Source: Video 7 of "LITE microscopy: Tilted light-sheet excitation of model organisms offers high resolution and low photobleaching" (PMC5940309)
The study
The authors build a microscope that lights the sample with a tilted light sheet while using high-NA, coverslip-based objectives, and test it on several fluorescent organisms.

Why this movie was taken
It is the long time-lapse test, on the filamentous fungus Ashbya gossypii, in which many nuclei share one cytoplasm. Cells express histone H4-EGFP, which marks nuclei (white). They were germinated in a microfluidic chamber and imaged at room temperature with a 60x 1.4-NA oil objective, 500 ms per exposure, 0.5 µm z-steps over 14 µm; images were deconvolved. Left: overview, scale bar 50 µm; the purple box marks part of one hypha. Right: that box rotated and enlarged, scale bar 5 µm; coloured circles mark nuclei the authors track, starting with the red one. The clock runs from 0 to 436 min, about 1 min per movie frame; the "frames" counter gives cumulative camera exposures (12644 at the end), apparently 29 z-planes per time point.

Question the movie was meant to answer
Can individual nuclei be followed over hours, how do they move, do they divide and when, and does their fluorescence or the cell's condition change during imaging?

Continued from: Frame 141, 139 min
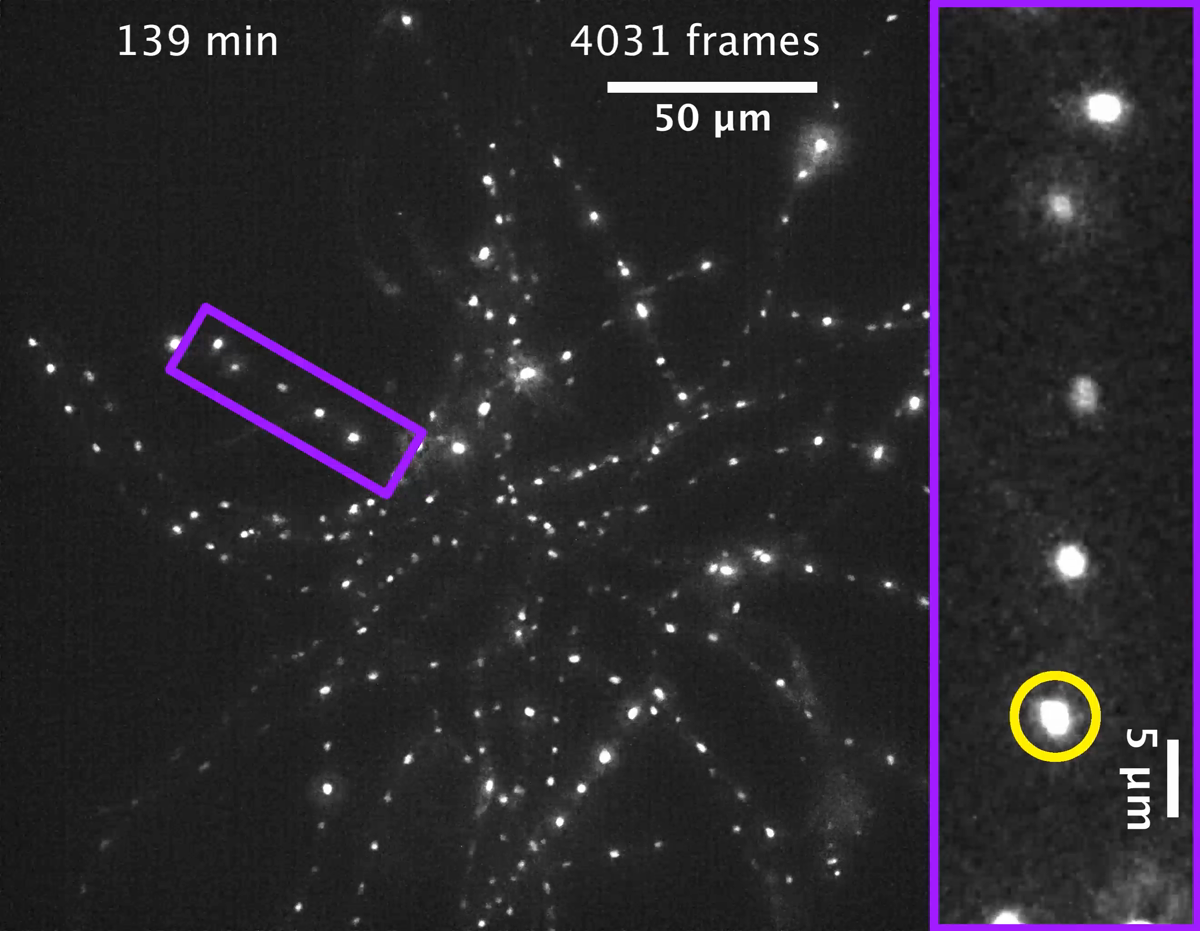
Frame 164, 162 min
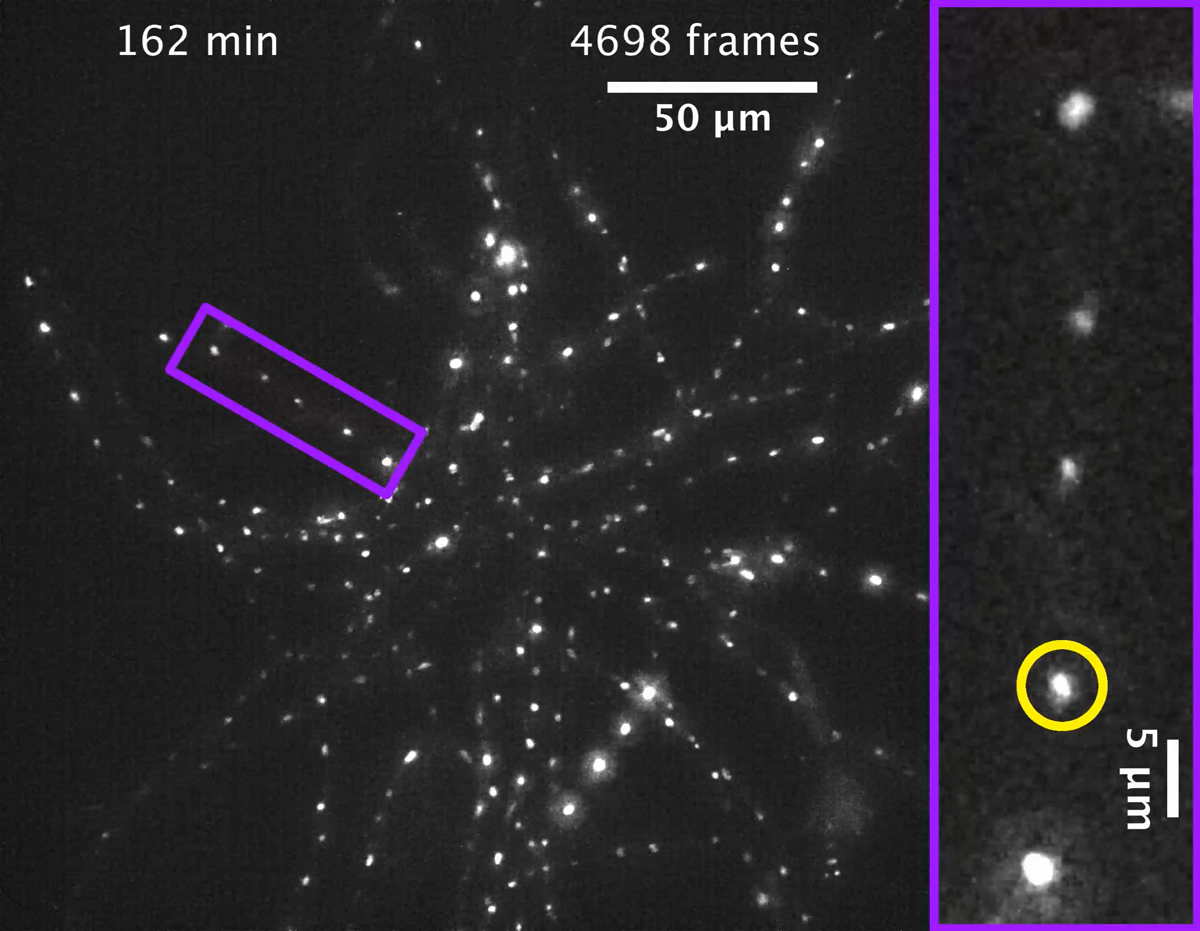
Most of the boxed row now moves away from the colony centre. By 147 min the second to fourth nuclei from the outer end have gone outward by about 7, 5 and 3 µm, and the tracked nucleus by about 2 µm. Shared direction suggests outward flow, but the graded distances, and a later 1–2 µm reversal of the fourth nucleus before it moves out again, imply local forces too, probably microtubule and dynein pulling.

The outermost nucleus instead shifts about 5 µm sideways, mostly by 147 min, while the second takes its former level. It may be entering a side branch; unlabelled walls leave a crossing hypha possible.

The tracked nucleus hovers, leaving a 14 µm gap to its outer neighbour. It has not visibly divided 65 min after its last mitosis, consistent with its earlier cycle of about 93 min. The neighbour's dimming at 154–158 min partly reverses. In the leftmost hypha, leading nuclei advance roughly 15 µm, probably following a growing tip, so transport persists after 4,698 exposures.

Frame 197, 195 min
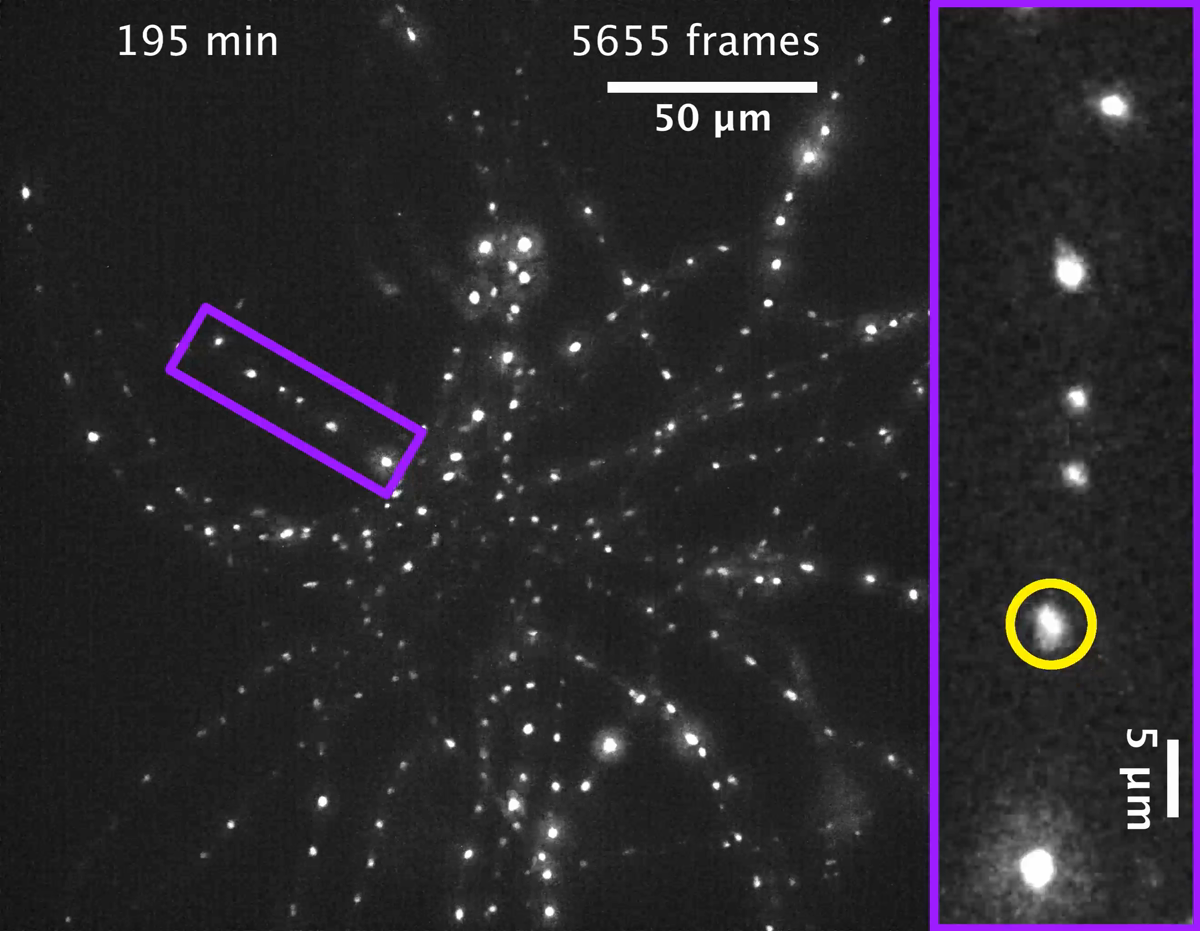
Two nuclei in the boxed hypha divide about 20 min apart, supporting out-of-step nuclear cycles. The outermost bright nucleus is single at 171 min, two bodies joined by a thin bridge at 173–174 min, and two separate bodies about 7 µm apart by 179 min, fitting anaphase spindle elongation followed by transport. The tracked nucleus's outer neighbour shuttles about 3 µm inward, outward and inward, then draws out and splits at about 192 min into two bodies that lie 5 µm apart by 195 min. If it is still the sister born at 97 min, its cycle lasted about 95 min. The nucleus between these two stays single and drifts about 4 µm outward.

The tracked nucleus has not visibly separated at about 98 min, so its cycle already slightly exceeds its earlier one of about 93 min. By 195 min it is elongated and has moved about 3–4 µm outward, possibly an early mitotic stage, although orientation or depth could explain the shape. In the leftmost hypha, leading label lies about 20 µm farther outward, consistent with continued tip growth after 5,655 exposures.

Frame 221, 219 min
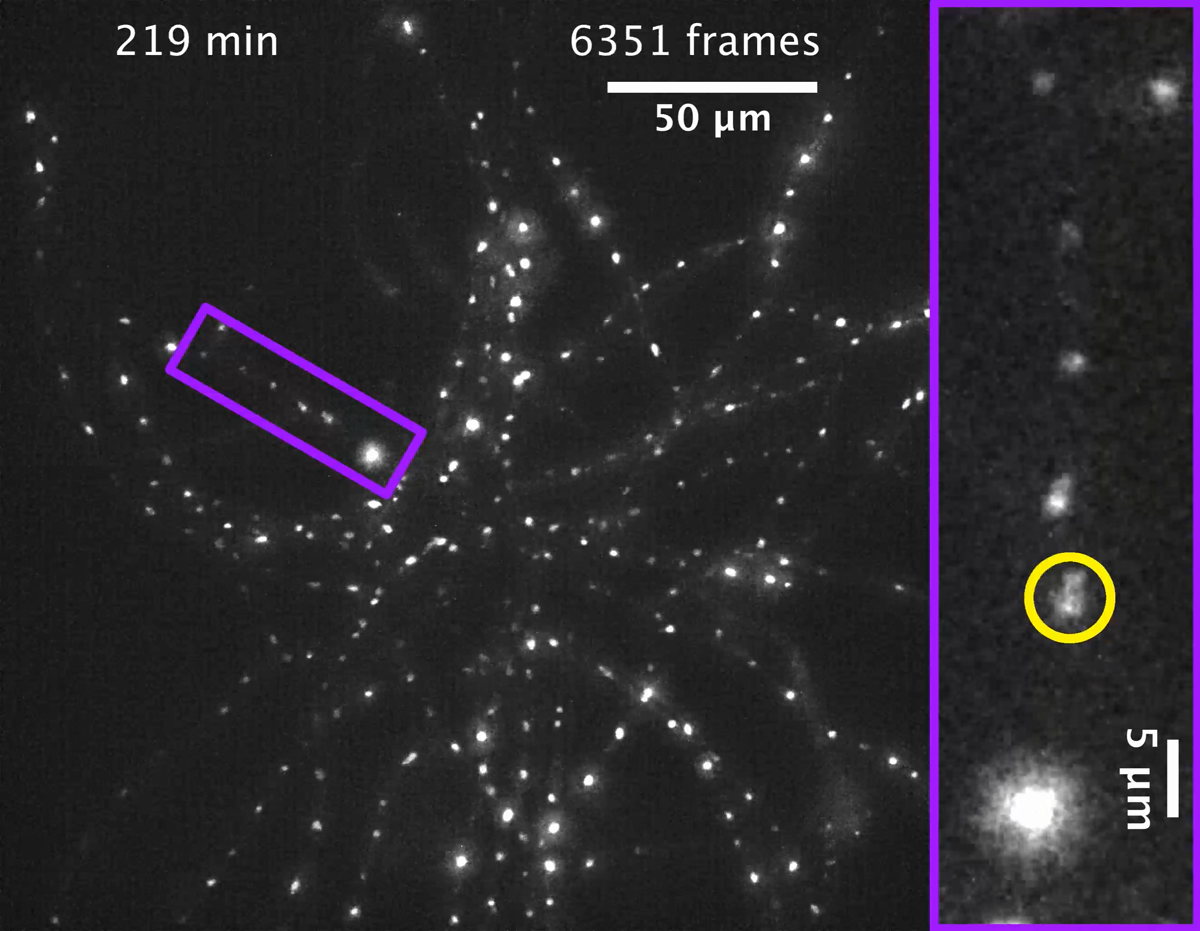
The boxed hypha gains a nucleus while the tracked nucleus still does not divide. The two bodies that replaced its outer neighbour drift from 5 to about 9 µm apart, supporting that division. The next nucleus outward, single at 197 min, is two-lobed at 199 min; within a minute or two one bright body has moved outward, and a dim one trails about 5 µm behind it by 205 min. Division there is very likely, about 7 min after its neighbour's.

At 219 min the tracked nucleus is about 122 min past its last mitosis, well beyond its earlier cycle of about 93 min. Because it was compact again by 199 min, the elongation at 195 min was not the start of a completed division. It looks two-lobed at 207 and 219 min, so its shape alone is not a reliable sign of mitosis.

It lunges about 4 µm outward by 209 min and has fallen 5 µm back by 216 min. It then moves about 3 µm outward by 219 min while its outer neighbour moves 3 µm inward, favouring individual microtubule–dynein pulling over shared flow. The outermost nucleus, now about 8 µm beside another, probably occupies a branch or crossing hypha. The leftmost hypha's leading label advances about 18 µm, consistent with continued growth.

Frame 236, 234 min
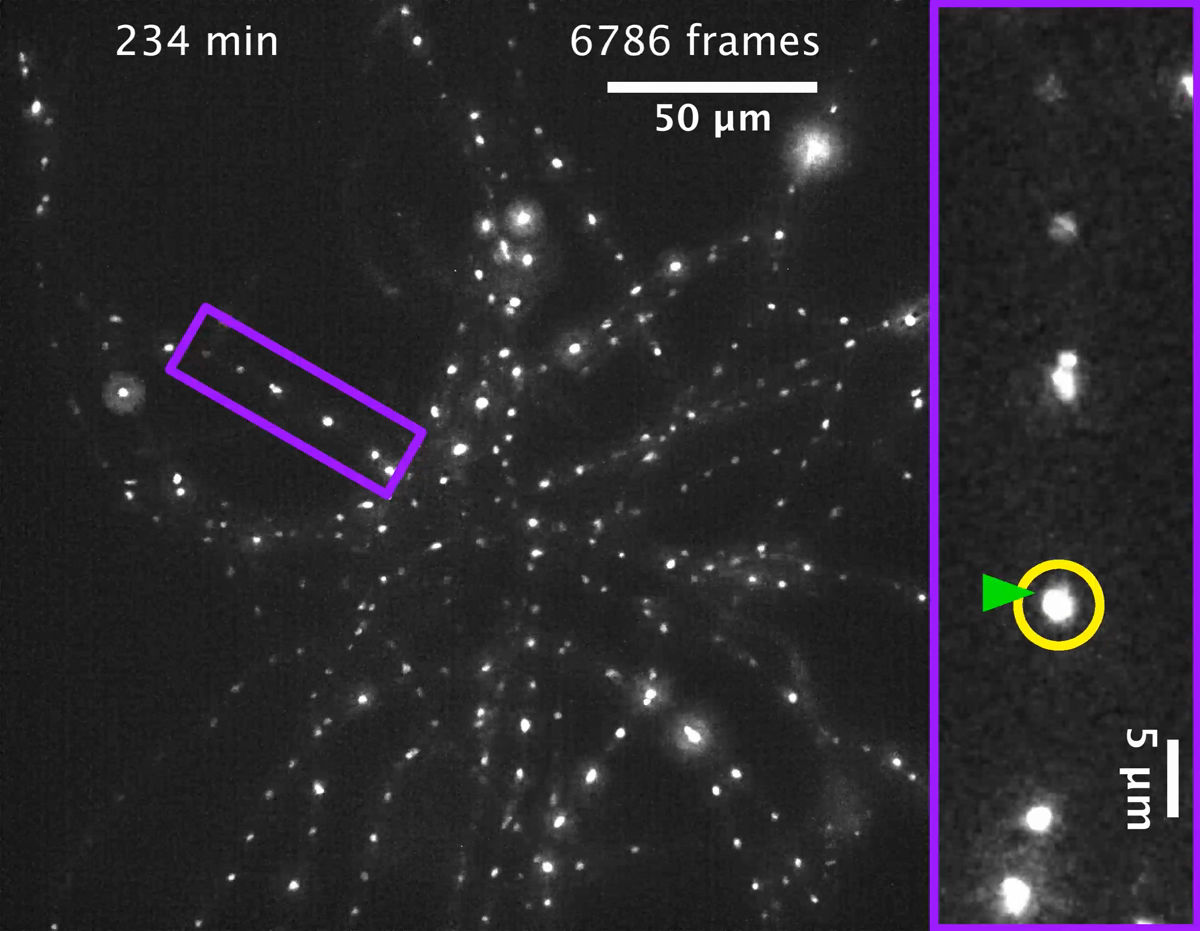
The boxed hypha moves neighbouring nuclei independently while the tracked nucleus stays nearly in place, drifting about 1 µm inward by 221 min and then back. Its outer neighbour travels about 8 µm outward: 3 µm by 227 min, another 1–2 µm by 231 min, and a last jump of about 3.5 µm that leaves it touching the next nucleus. The gap behind it widens from about 6 to 14–15 µm. The nucleus beyond that pair goes about 3 µm inward by 227 min, then 3–4 µm back. Opposed movements and bursts again favour microtubule–dynein pulling over shared flow. The bilobed body at 234 min is therefore probably two nuclei meeting, not mitosis.

The tracked nucleus changes from dim and two-lobed to bright and compact by 221 min. The authors' arrowhead at 234 min probably flags a coming event, but no chromatin separates 137 min after its last mitosis, so compaction before division and a focus change both remain possible. In the leftmost hypha, the leading label advances about 14 µm, consistent with continued growth.

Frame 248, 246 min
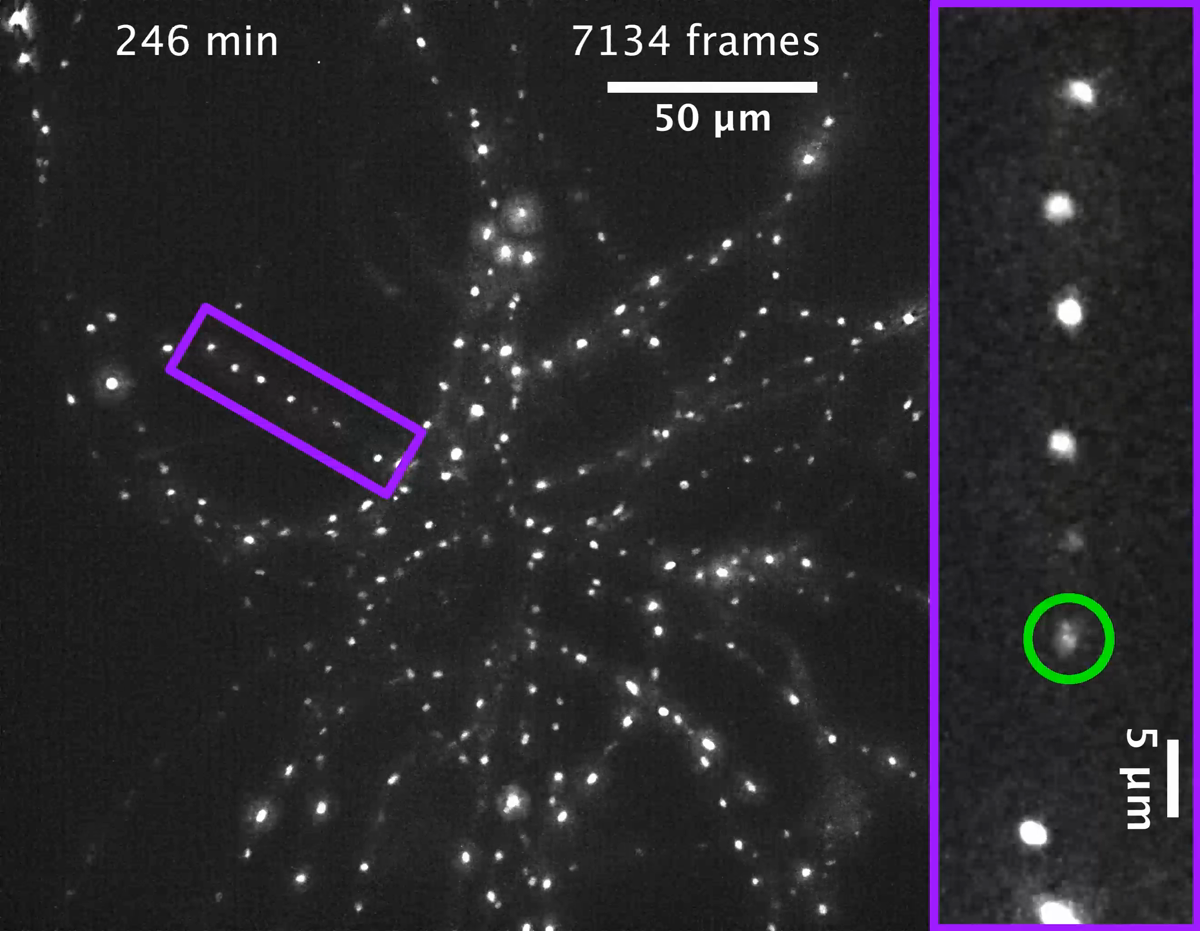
The tracked nucleus finally divides, about 140 min after the 97-min mitosis. Its H4-EGFP carries a small outward tail at 236 min, and at 240 min a fainter body lies about 3 µm outward. That body is not resolved at 242 min, then reappears 3.7 µm away at 244 min and 6.3 µm away at 246 min. A net gain of one nucleus here fits a spindle separating the chromatin, followed by cytoplasmic transport. The authors follow the inner daughter.

If tracking held across the 126-min jump, this cycle exceeds the previous one by about 50 min. If the nucleus that divided near 195 min was its sister, the two took about 140 and 95 min in shared cytoplasm, suggesting locally or individually set timing.

The touching pair separates within 4 min, its members moving about 3 µm outward and 4 µm inward. This supports a meeting at 234 min and restores more even spacing, probably through microtubule forces. Mitosis after roughly 6,800 exposures argues against permanent light-induced arrest.

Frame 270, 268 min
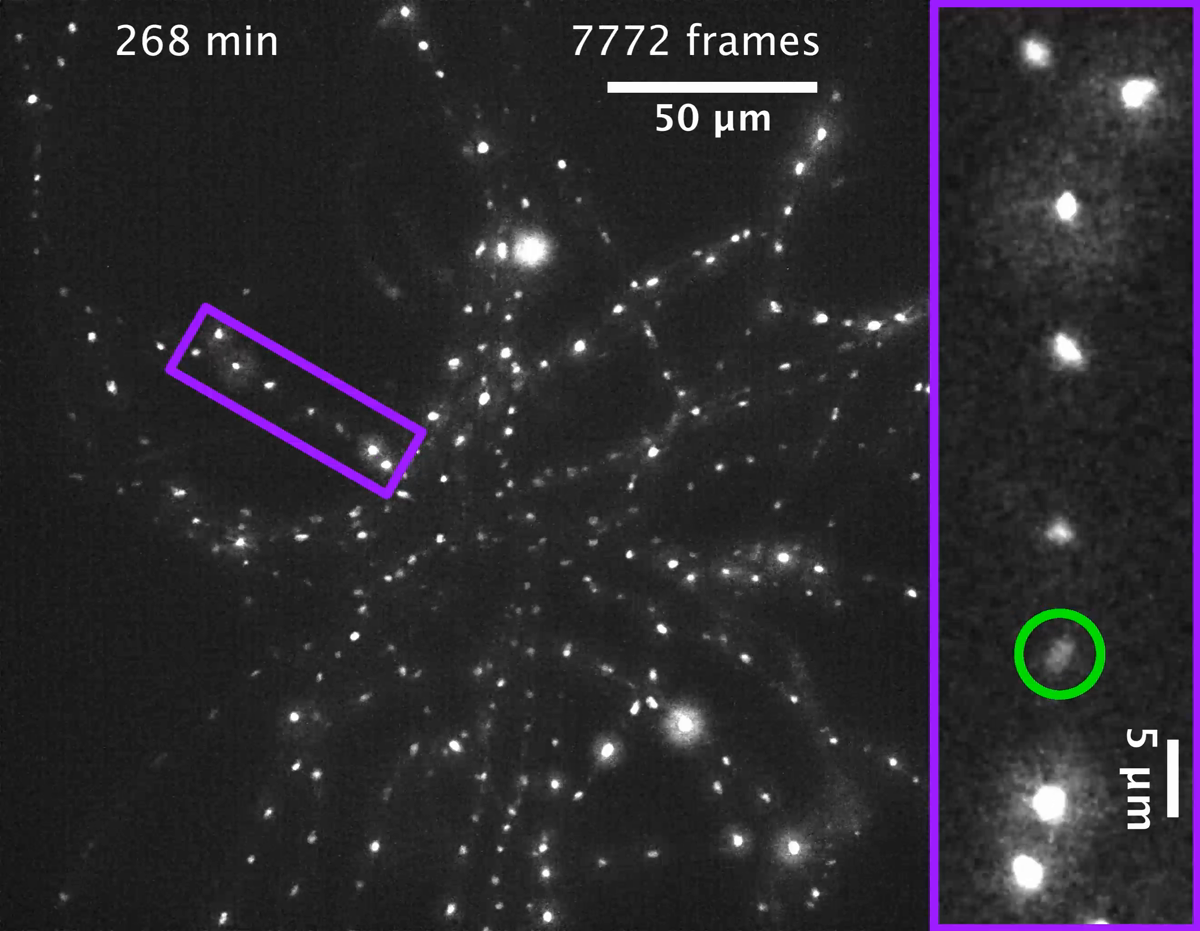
The three nuclei outward of the new daughter pair are carried away from the colony centre, but not together, while the followed daughter settles into interphase. The innermost of the three moves about 8 µm outward by 250 min, about 5 µm of it between 247 and 248 min, and comes within 2–3 µm of the next. That next nucleus then moves about 5 µm outward as the first falls back 2 µm, leaving them about 9 µm apart. The third is meanwhile carried about 5 µm outward to lie beside the outermost nucleus. The number of bright nuclei is unchanged, so a meeting is likelier than a division. The burst and recoil fit dynein pulling on individual nuclei followed by microtubule-based separation, perhaps with some flow.

The tracked daughter slips about 1.5 µm inward by 248 min, recoils 2.5 µm outward by 252 min, holds within about 1 µm until 264 min, then moves 2 µm inward. Its sister goes over 4 µm outward by 253 min and later returns; their gap peaks near 10 µm and ends near 8 µm. The persistent pair supports the 246-min division. The outermost nucleus again moves sideways, fitting a branch or a crossing hypha.

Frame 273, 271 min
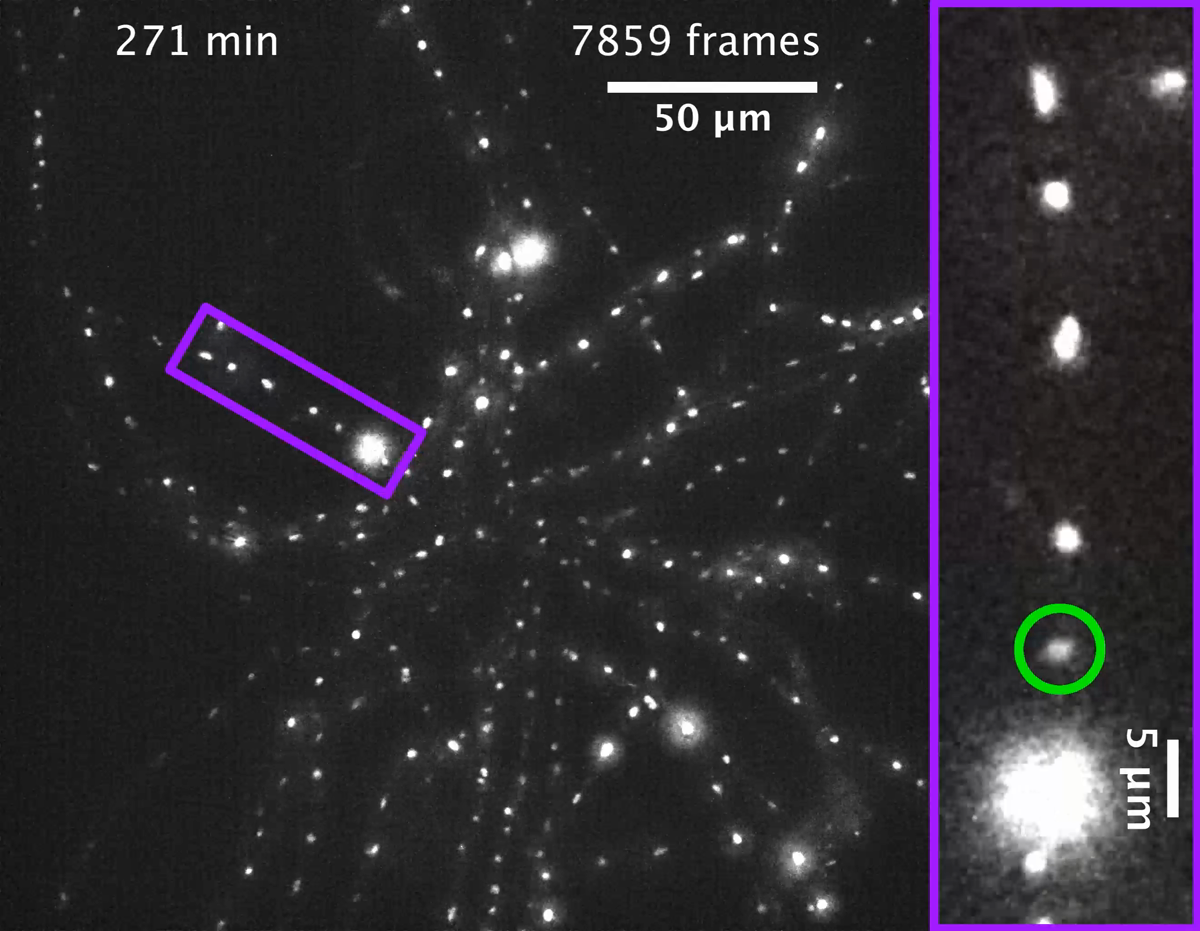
The boxed hypha shuffles its nuclei over 1–2 µm while both daughters of the 246-min division stay in interphase. The tracked daughter barely moves. Its sister and the next nucleus outward each slip a little over 1 µm inward by 270 min, then recoil outward. Their parallel motion fits brief flow or a shared microtubule connection. In the last minute, however, the outermost nucleus of the row elongates along the hypha and moves about 2.5 µm inward, against its neighbours, closing a gap from 10 to under 7 µm. That opposition favours a local pull, probably by dynein. The side nucleus drifts steadily 2 µm farther away, again fitting a branch or crossing hypha.

The tracked nucleus's inner neighbour flares within one minute and stays intense without moving. Histone synthesis cannot raise label that fast, so depth and deconvolution effects are likelier than chromatin change. The sister's brief lobing, only about 24 min after division, resolves to one compact body, so it is not mitosis.

